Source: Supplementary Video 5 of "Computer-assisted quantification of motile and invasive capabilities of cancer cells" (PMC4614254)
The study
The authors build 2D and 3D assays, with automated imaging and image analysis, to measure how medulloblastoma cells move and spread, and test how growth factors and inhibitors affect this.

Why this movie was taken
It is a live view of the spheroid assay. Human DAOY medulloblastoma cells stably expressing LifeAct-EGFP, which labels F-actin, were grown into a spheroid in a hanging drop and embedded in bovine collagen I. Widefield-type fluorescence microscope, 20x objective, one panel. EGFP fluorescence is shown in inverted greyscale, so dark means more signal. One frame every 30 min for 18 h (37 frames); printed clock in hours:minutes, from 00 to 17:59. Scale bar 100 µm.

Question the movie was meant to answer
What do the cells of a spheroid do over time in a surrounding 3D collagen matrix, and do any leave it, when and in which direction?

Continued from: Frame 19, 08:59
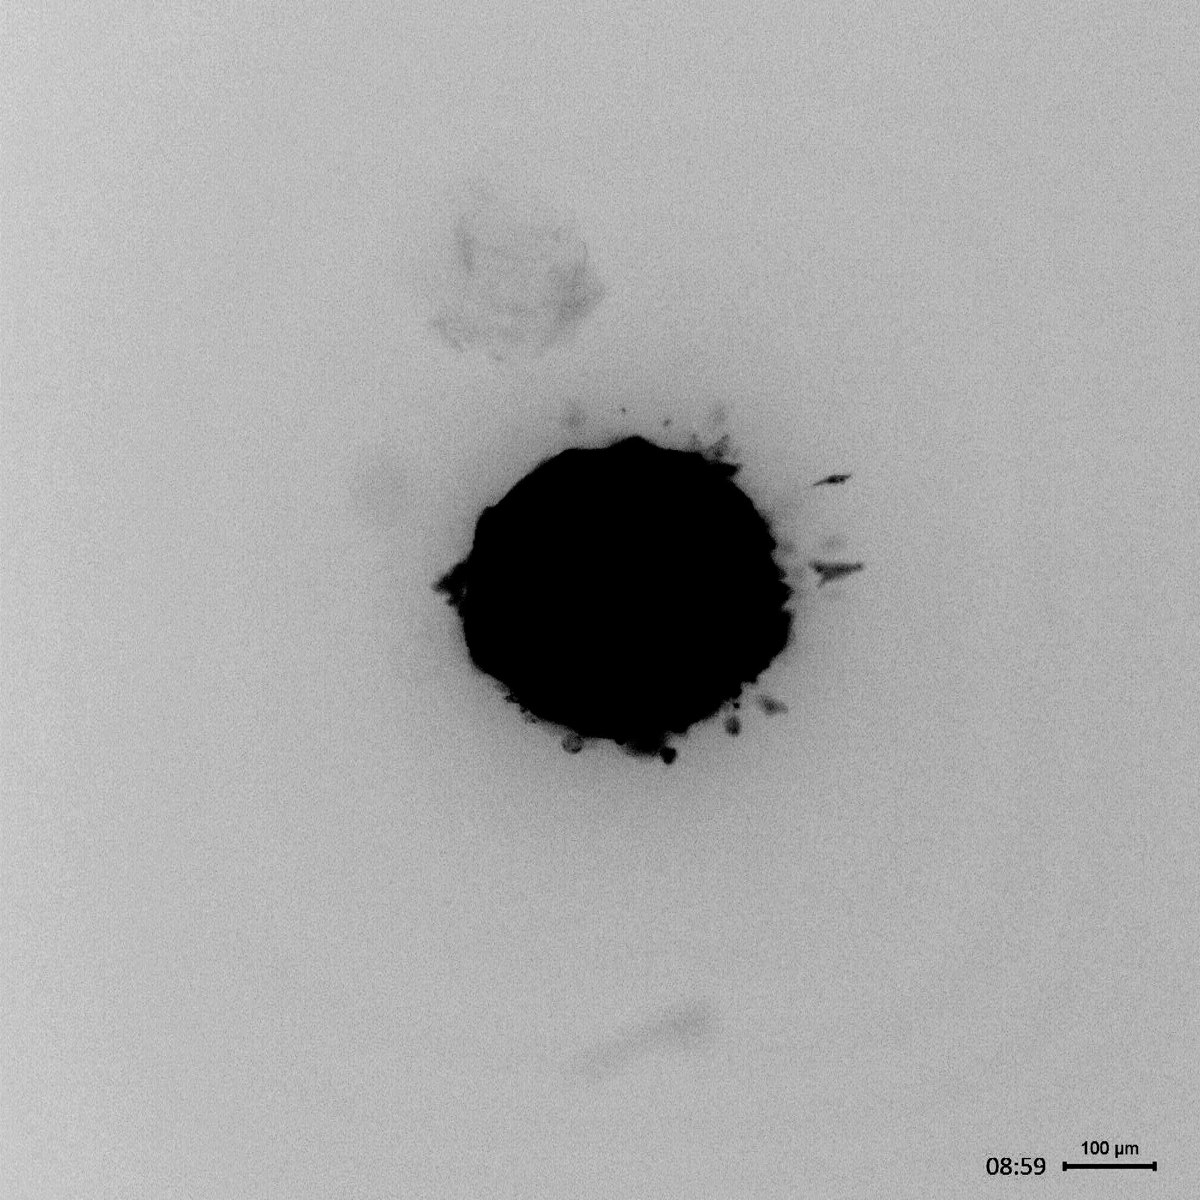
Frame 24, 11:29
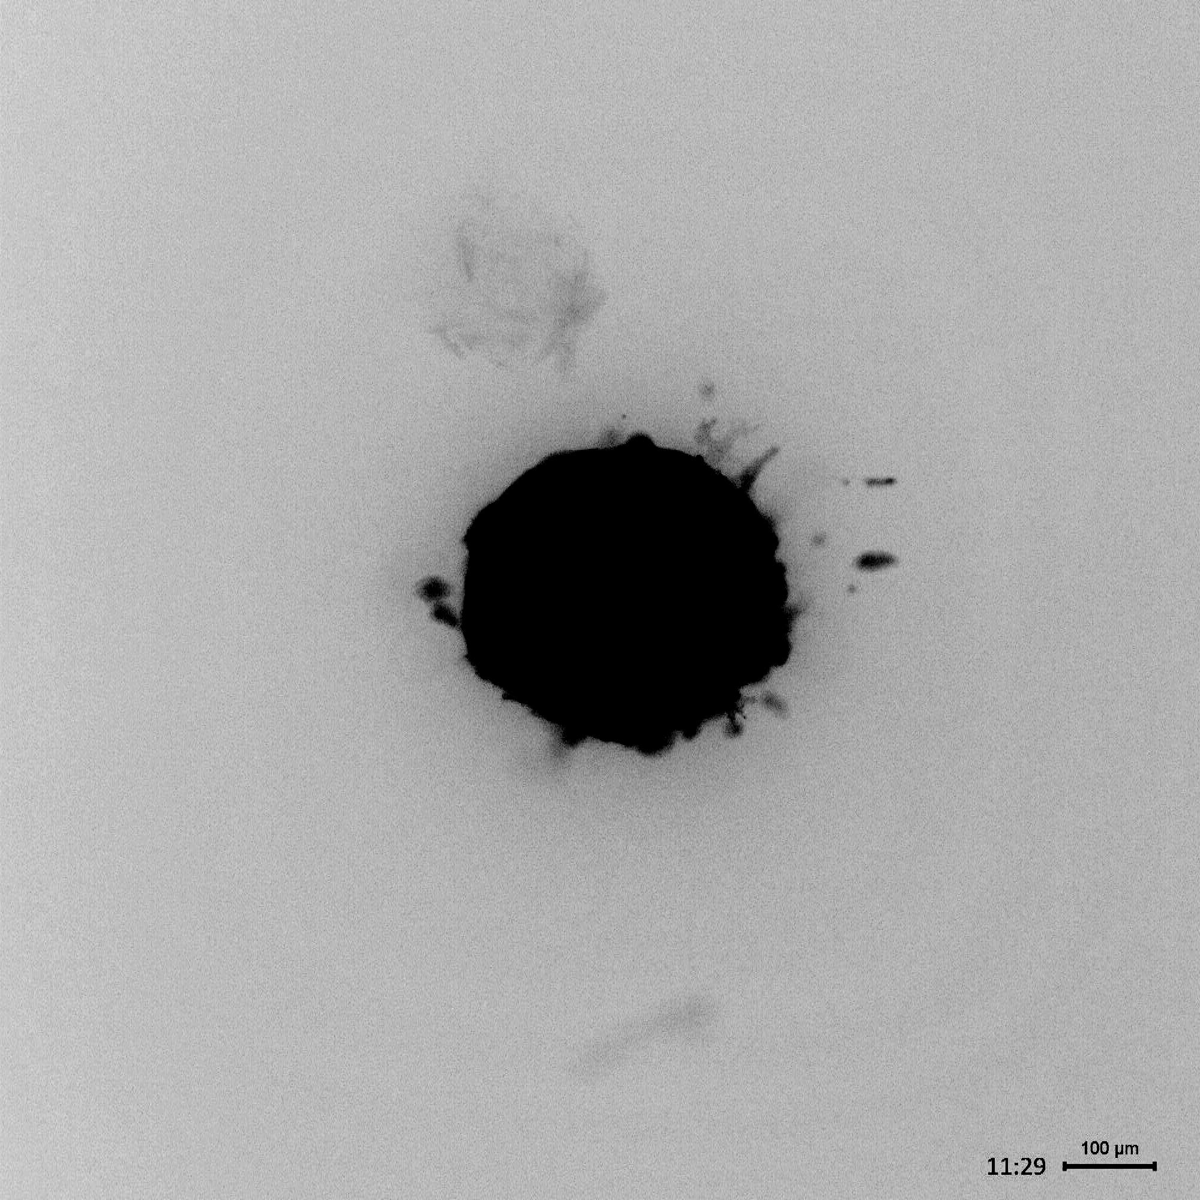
The two leading cells have broken their stalemate and are again migrating outward, by different routes. The second stretched to roughly 95 µm by 09:59 while its rear lingered near the spheroid, then drew that rear in by 10:59, leaving a compact, F-actin-rich body well clear of the rim. This is the clearest cycle yet of anchoring, extension and, probably, actomyosin-driven rear release. The first cell stayed short until 10:29, then moved about 35 µm outward in an hour, suggesting that one end had gained the stronger grip.

On the opposite flank, the branched tuft gathered into two rounded bodies, the outer apparently separated, probably cells emerging. A knob on the upper leading flank re-extended into a forked arm. Above the spheroid, a blurred body drifted about 70 µm outward, possibly a cell invading another plane.

Detachment below is incomplete. The rounded knob has merged back into the rim, near where a blurred projection now reaches into the collagen, and a small body shows a branched link to the rim, so some attempts stall or reverse.

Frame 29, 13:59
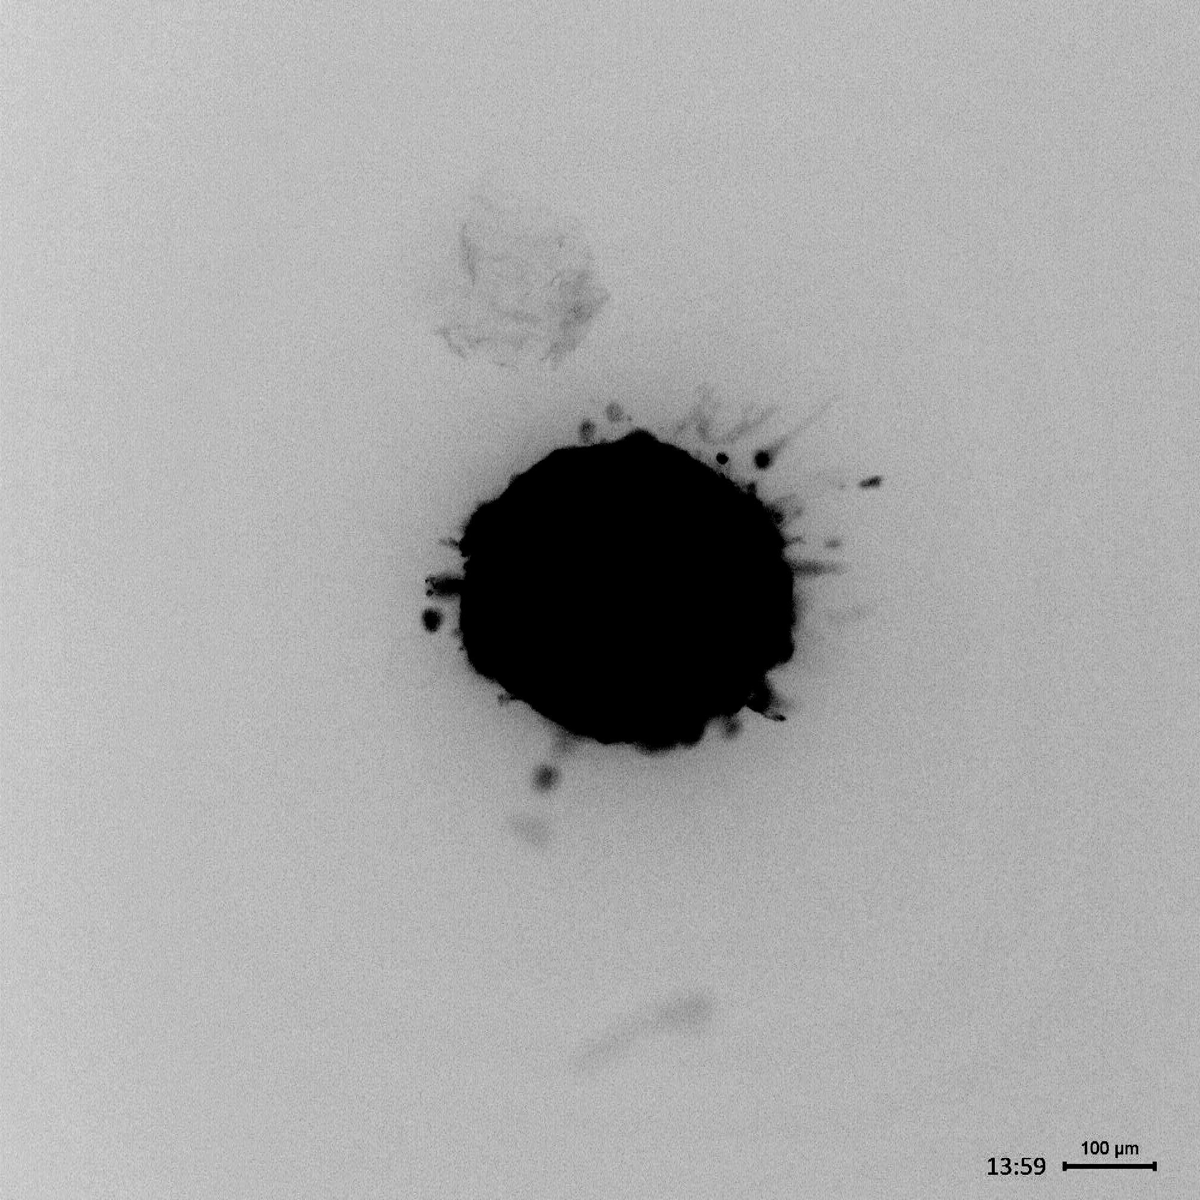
Cells keep leaving the spheroid, but escape is proving reversible. The second cell turned back: it stretched toward the spheroid and by 12:59 its inner end had reached or overlapped the rim, its outer tip retreating about 50 µm in 90 minutes. It probably switched its dominant front to the inner end, perhaps along the fibre path it used to leave, though a persistent tether could also have pulled it in. The first cell shortened and slipped about 10 µm inward, so the renewed advance I described was short-lived.

On the upper leading flank, the forked arm separated from the rim by 12:29. By 13:59 a rounded, F-actin-rich body lay behind a faint arm reaching roughly 100 µm outward, possibly one cell with its body lagging, or two overlapping. A smaller body rounded up nearby; contraction, mitosis or death could explain it.

Below, the blurred projection left the rim by 12:29. Its inner part then rounded up and stalled while a fainter body ahead of it drew apart by 13:29, so this may be two cells at different depths. On the opposite flank, the outer body rejoined the rim as a spiky projection, while its neighbour separated.

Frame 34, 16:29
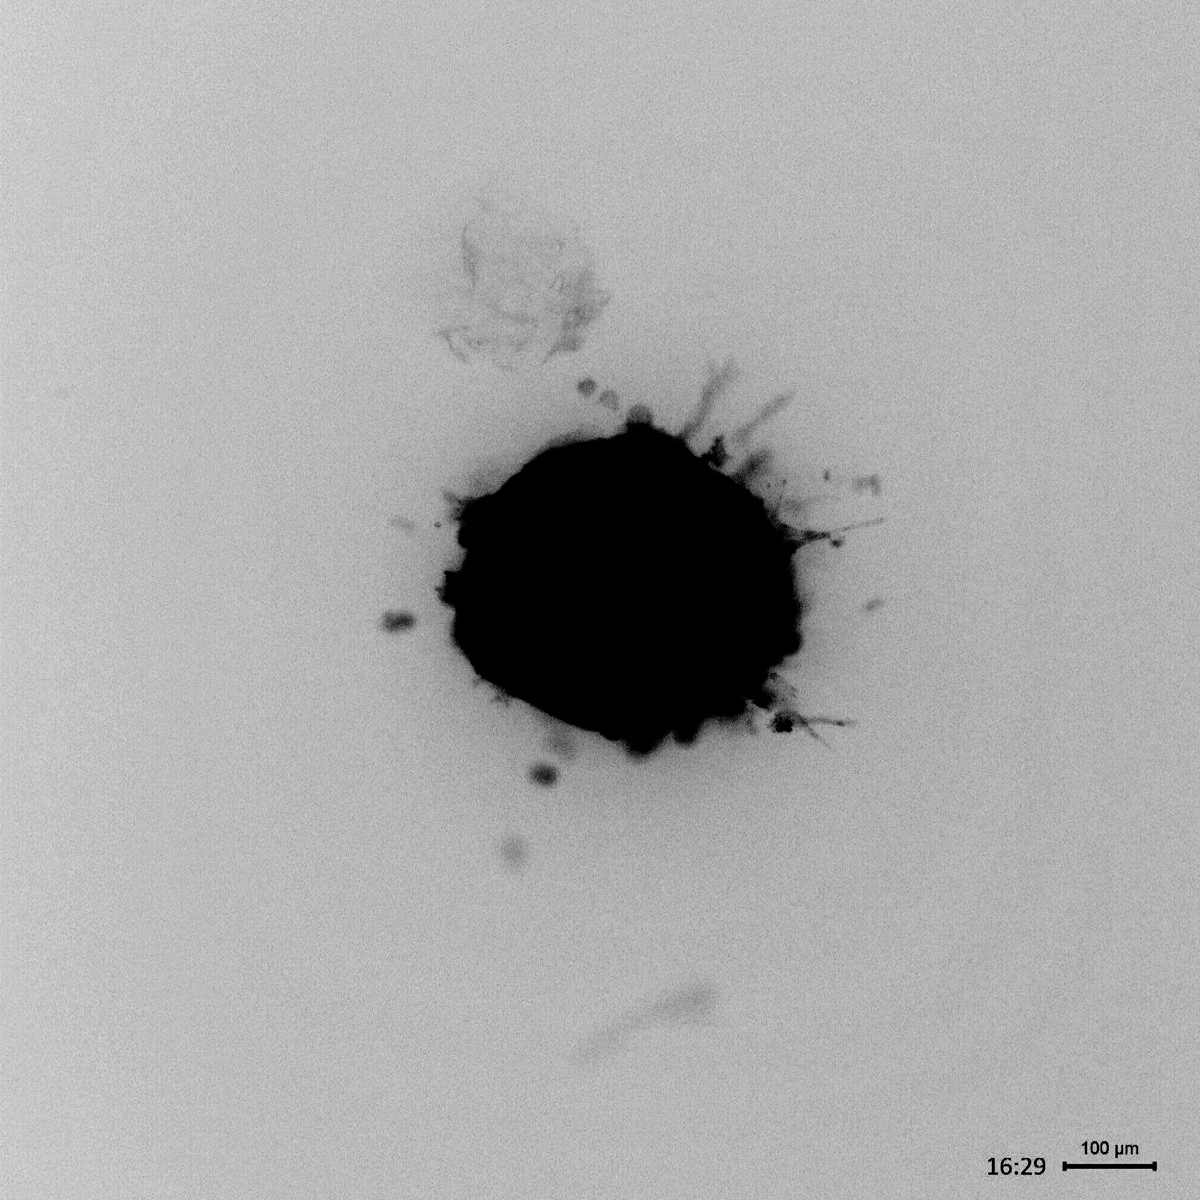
Invasion is now broad, with cells around the rim alternating between rounding up and sending out fresh actin-rich fronts. On the opposite flank, the separated body stayed rounded until about 14:59, took a branched shape by 15:29, then sped up and ended some 35-40 µm further out. It probably regained traction on collagen, while its spiky neighbour withdrew into the rim. At lower right, the knob grew a forked leading process, its tip advancing roughly 70 µm, with an F-actin-rich body now behind it. Below, the rounded cell stayed put while the fainter body ahead of it moved about 30 µm outward.

On the original leading flank, the second cell's retreat went further: only a short stub remained at the rim at 14:29 and none by 14:59, so it probably rejoined the spheroid, unless it passed out of focus over the rim. A fine arm nearby reached about 100 µm, suggesting active searching along fibres.

The first cell rounded up by 14:29, then broke into faint pieces after 15:29; division, death or leaving focus could each explain this. On the upper leading flank, the larger rounded body slid back into a blurred projection joining the rim, and the smaller gave way to a branched tuft, favouring reversible contraction over death.

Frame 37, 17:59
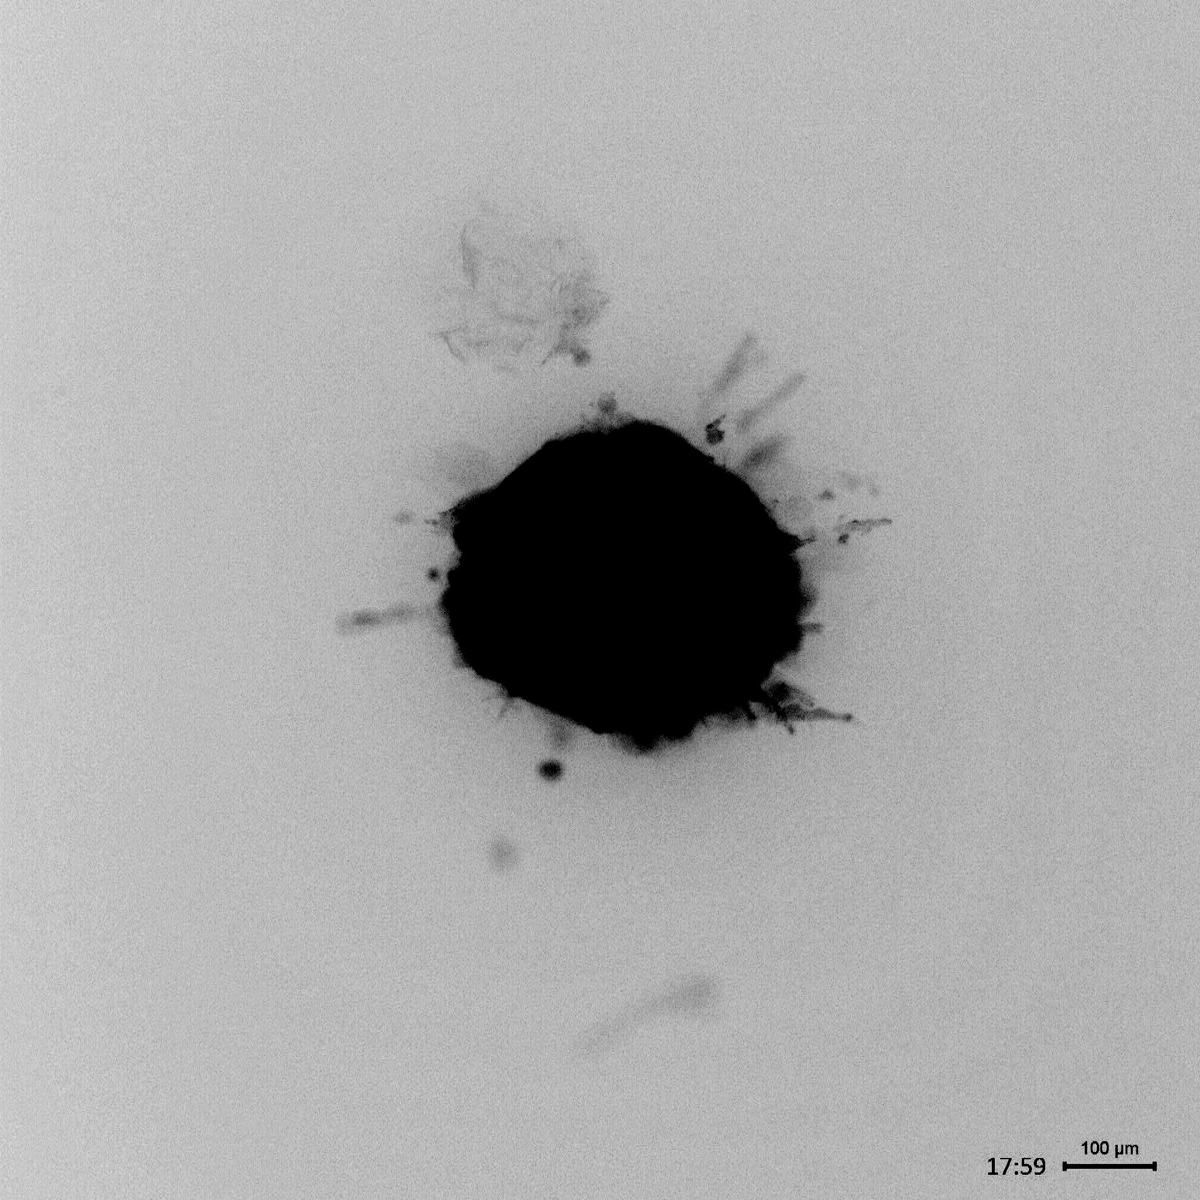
By 18 h the spheroid is still sending cells into the collagen around much of its rim, yet most of its mass stays cohesive. On the opposite flank, the separated cell stretched from about 35 to 90 µm: its tip advanced roughly 40 µm in 90 minutes without slowing, while a faint trailing process reached back almost to the rim. Actin assembly probably drives the front while the rear stays extended, perhaps along a fibre.

On the upper leading flank, two blurred arms shifted roughly 20-40 µm outward and their inner ends cleared the rim, suggesting cells advancing slightly out of focus; the branched tuft beside them drew into a compact body. Above the spheroid, one of two blurred, rounded bodies moved about 30 µm further out while the other stayed near the rim. The fine arm nearer the first cell now has a gap near its base, so rear release, breakage or a thin tether is possible.

At lower right, the tip stalled while the compact body gave way to a broad projection joined to the rim, so that cell has not escaped. The first cell's faint pieces never re-formed a spindle, leaving its fate unresolved.

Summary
In this spheroid of DAOY cells, cell-cell adhesion and cortical tension probably hold the mass together, while surface cells use actin-driven protrusions to grip and explore the collagen. The rim was nearly smooth at the start. By 59 min, branched F-actin-rich tufts were growing, mostly on one flank. A wedge on that flank showed a gap behind it by 02:29 and stretched outward by 03:59, apparently the first cell to leave. A second followed by cycles of extension, probable anchoring and rear release, clearly separated only between 08:59 and 11:29. Protrusion and detachment then spread to the opposite, upper and lower rim. Progress was uneven: the first cell stalled and later broke into faint pieces, and the second turned back, reached or overlapped the rim by 12:59 and could no longer be seen outside it by 14:59. At 17:59, elongated cells or arms radiated from several sides, yet most of the mass remained together. Integrin adhesion, actomyosin contraction and matrix digestion are inferred from other work, as only F-actin was labelled.

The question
Partly answered. Surface cells probe the collagen within the first hour, and some leave. The first apparent exit is at 02:29-03:59, the second is secure by 10:59-11:29, and further apparent exits occur on other sides by 13:59-17:59. Cells leave roughly radially, first from one flank and later around much of the rim, but they pause, shorten and sometimes return. Frames 01:29, 03:59, 08:59, 13:59 and 17:59 show this best. The number and final fate of escaping cells remain unclear: the spheroid is saturated, many cells are out of focus, and thin tethers could be missed.

File order makes this the spheroid without added growth factor. In the companion spheroid movie, which that order makes the EGF one, no cell clearly left before about 06:00, but by 17:59 roughly five times more actin-positive area lay beyond the rim. That fits EGF driving more cells out, but one spheroid of each cannot establish an EGF effect, nor can this one show a preferred direction.

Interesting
First, the collagen may be drawn inward. Two blurred objects on opposite sides of the spheroid moved roughly 30 and 45 µm closer to it between the start and 17:59, after allowing for a shared sideways shift, so simple stage drift cannot explain it. Tumour spheroids of some cell types contract collagen around them (PMC7192581), and glioblastoma spheroids can do so even before cells migrate out (PMC11069407). Gel settling or movement of the objects themselves remains possible. Moderate confidence. Embedded beads, fibre imaging and myosin inhibition would test it.

Second, escape seems reversible. The second cell's return could reflect a polarity switch, a tether, or matrix recoil carrying it. I am fairly sure it moved inward, unsure why, and its final disappearance could be a change of focal plane. Confocal stacks with membrane and nuclear labels, plus laser cutting of any tether, would separate these.

Third, the spheroid widened from about 325 to 390 µm, mostly after 01:29, with less growth along the other axis. Collective spreading, division or blurred overlying cells could explain it. Moderate confidence in the widening, low in the cause. Nuclear tracking in 3D with and without a proliferation block would help.

